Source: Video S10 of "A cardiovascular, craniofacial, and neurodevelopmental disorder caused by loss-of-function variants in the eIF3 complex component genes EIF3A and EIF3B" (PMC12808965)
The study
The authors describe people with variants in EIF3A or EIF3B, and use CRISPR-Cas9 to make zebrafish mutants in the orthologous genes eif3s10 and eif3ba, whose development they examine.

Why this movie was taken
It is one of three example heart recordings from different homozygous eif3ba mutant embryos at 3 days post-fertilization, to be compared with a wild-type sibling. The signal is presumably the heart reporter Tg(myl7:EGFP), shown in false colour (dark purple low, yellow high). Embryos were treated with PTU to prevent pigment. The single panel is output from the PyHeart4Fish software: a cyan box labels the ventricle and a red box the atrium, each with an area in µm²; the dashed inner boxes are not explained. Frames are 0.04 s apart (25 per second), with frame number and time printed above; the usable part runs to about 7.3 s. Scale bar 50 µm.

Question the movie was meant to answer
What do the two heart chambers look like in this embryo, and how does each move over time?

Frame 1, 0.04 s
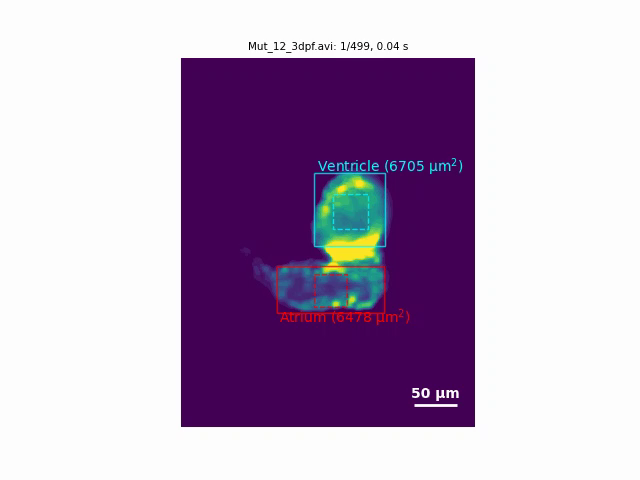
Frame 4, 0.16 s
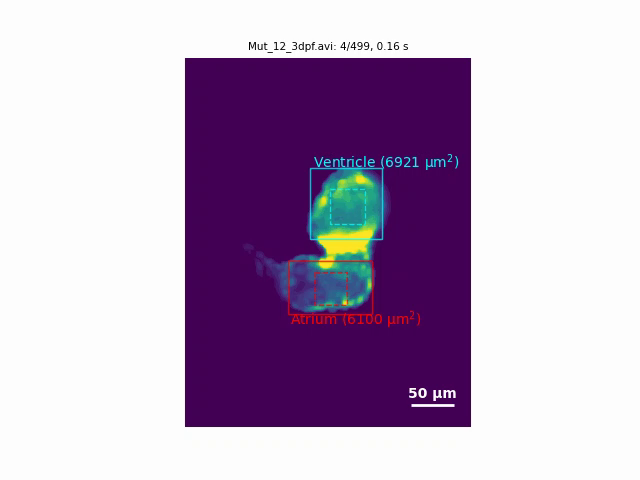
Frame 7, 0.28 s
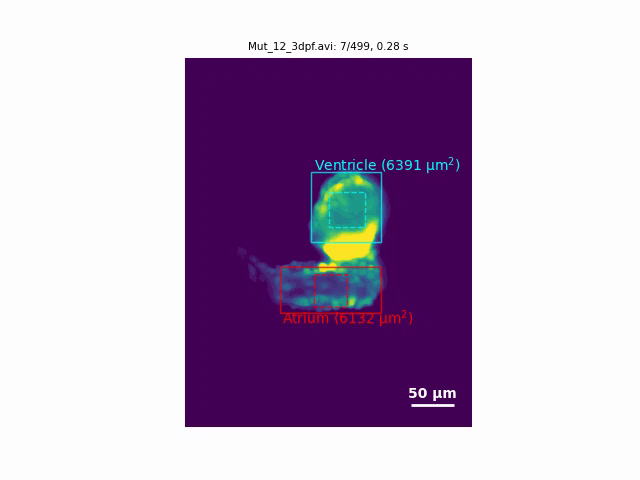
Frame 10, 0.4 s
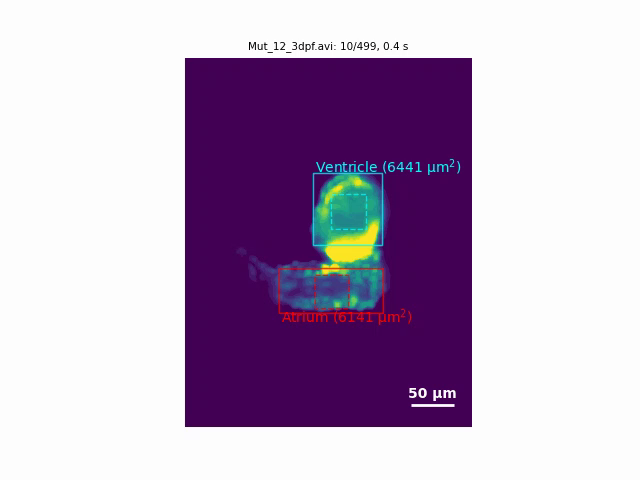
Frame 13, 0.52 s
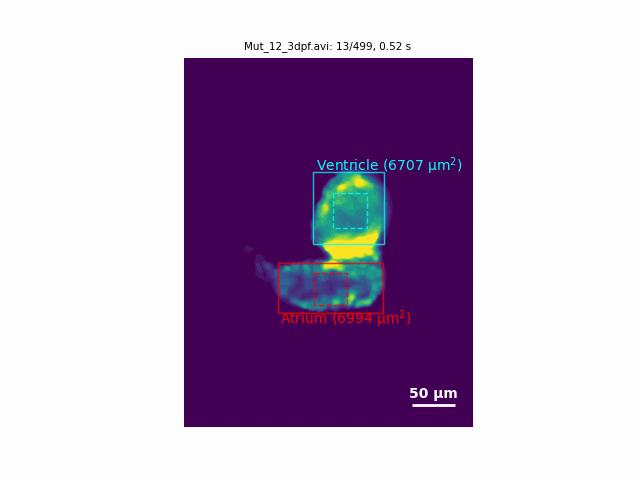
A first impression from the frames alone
A small reporter-bright canal element changes shape in step with the beat: flat, single round knob, then paired lobes. The frames show a very bright element between the chambers that the notes treat only as part of the 'canal'. It is a single rounded knob when the atrium is compact (frames 4, 16, 27, 73, 84, 120, 131, 177). It is flatter and merged toward the dense muscle when the atrium is entering or leaving its squeeze (37, 63, 94, 141, 167). It is a pair of lobes during the ventricular hold (10, 21, 79, 89, 125, 136, 183). The same forms recur at matched phases across the movie. Established: canal myocardium is electrically distinct and slow-conducting, and its motion helps limit backflow before valve leaflets mature. Inference: the knob and lobes may be canal muscle constricting or folding to act as a sphincter, with a cycle distinct from both chambers. The plain alternative is a static fold seen at changing angles as the canal moves about 8 µm.

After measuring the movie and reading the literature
Bright canal muscle bunches up each atrial squeeze
In this mutant zebrafish heart a bright bit of muscle where the two chambers join narrows from a wide, often two-lobed shape to one round knob at every atrial squeeze we could measure; a second mutant shows a similar knob, so ordinary folding of the wall is the likeliest reading, though its cause was not tested.

What cannot be tested comes first: whether this muscle contracts by itself, and whether it narrows the blood channel, needs fast 3D imaging with a lumen marker. The movie shows shape only.

At the join between atrium and ventricle, on the venous side, this mutant heart carries a small, very bright patch of muscle reporter. It narrows at each atrial squeeze and spreads in the ventricular hold in 40 of 40 measurable beats, by 8.5 um. Enlarged frames show one round knob and, in the hold, two lobes. The lobes are less constant: found in 62-76% of hold frames, and height rose at the knob in 33 of 40 beats, not all. The 'flat' form mixes several pictures.

The proposed sphincter with its own cycle is not supported. The outer canal waist is wider in the ventricular hold in 38 of 38 beats, the reverse of closing against backflow. That outline is not the lumen, and 12 frames per beat leave a small lag possible.

The likeliest account is that the atrial roof bunches against the canal shoulder. The distance from the canal to the atrium's venous edge is also shorter at the squeeze, in 39 of 39 beats. It correlates with patch width overall (r 0.58) but barely within a phase (r 0.15), so the link may be no more than shared rhythm. The canal also tilts about 15 degrees each beat, and out-of-plane tilt remains open.

Five other movies were opened. One mutant (mmc7) makes a similar knob in 25 of 25 beats, from a row of roof beads. An earlier automatic test of it came out reversed because the atrial marker was half a beat off. By eye, two more mutants and one wild-type sibling brighten or bend at the same shoulder; the second wild type does so weakly. Paired lobes appear in none of the five. Nothing here shows an effect of the mutation.

The source passages read, Figure 4, the supplement text and Figure S7 do not report this. The nearest paper opened already describes compression and stretching of heart tissue on every beat; what is left is a local shape in one or two embryos. I regard it as an ordinary example, of low interest.

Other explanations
1. Rigid tilt of a static fold: about 15% alone, probably contributes. For: the dense band turns from about -9 to -24 degrees each beat, and for phase 0 an in-plane rigid fit is almost as good as a stretch fit (residual 0.30 vs 0.27). Against: for phase 1, 0.28 vs 0.16; hold-to-hold controls 0.01-0.04; a pure out-of-plane tilt needs about 45 degrees (17/24 px). Untestable without 3D, so not excluded.
2. Sphincter with its own cycle: about 5%. For: canal muscle is a distinct tissue (established knowledge); width peaks (0.65 of a cycle) at neither the fitted atrial peak (0.91) nor the dense-band peak (0.48), which leaves a small lag possible. Against: the outer canal waist is wider in the hold in 38 of 38 beats by 7.2 px (8.8 um), 56 against 49 px, the reverse of closing against backflow. This is the outer outline; the lumen test cannot be run here.
3. Display artefact: about 5%. Jitter, box line and clipping change outlines, but do not explain a within-frame width change in 40/40 beats.

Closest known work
PMC2773122 (passages opened) is nearest: live zebrafish heart imaging; the canal is a constriction with the most reversing flow, and both heart layers undergo 'a compression-stretching sequence during each contraction'. Same: tissue deformation on each beat. Left as new: only the shape of this bright patch (knob, lobes) in one mutant and a knob in another.
PMC10126419 (passages opened): PyHeart4Fish separates chambers from the canal by brightness thresholds; explains boxes and colours, no canal shape.
Not opened, search abstracts only: PMC3751826 (wall motion and canal stress in zebrafish), PMC11346936 (canal pressure and wall strain in medaka), PMC406391 (myocardial function and cushions). They may contain closer cases.

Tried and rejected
First decoding run returned nothing, redone in a check. Panel-edge registration gave mixed results, so within-frame distances are used. First element detector missed fused frames, replaced. Ventricle mask area was not used for timing because it gave a peak at phase 0.62, in conflict with box labels; it may include canal pixels. First per-beat test in mmc7 came out reversed, 0 of 25 at the marked minima and 24 of 24 at the mid-beat control. Its atrial mask proved to be about half a beat off (8-12 frames of 20), with its largest values around the visible squeeze, against the box labels, so it was dropped; knob peaks were then found directly and 25 frames inspected. That recount is not blind to the knob and gives repetition, not an independent timing.

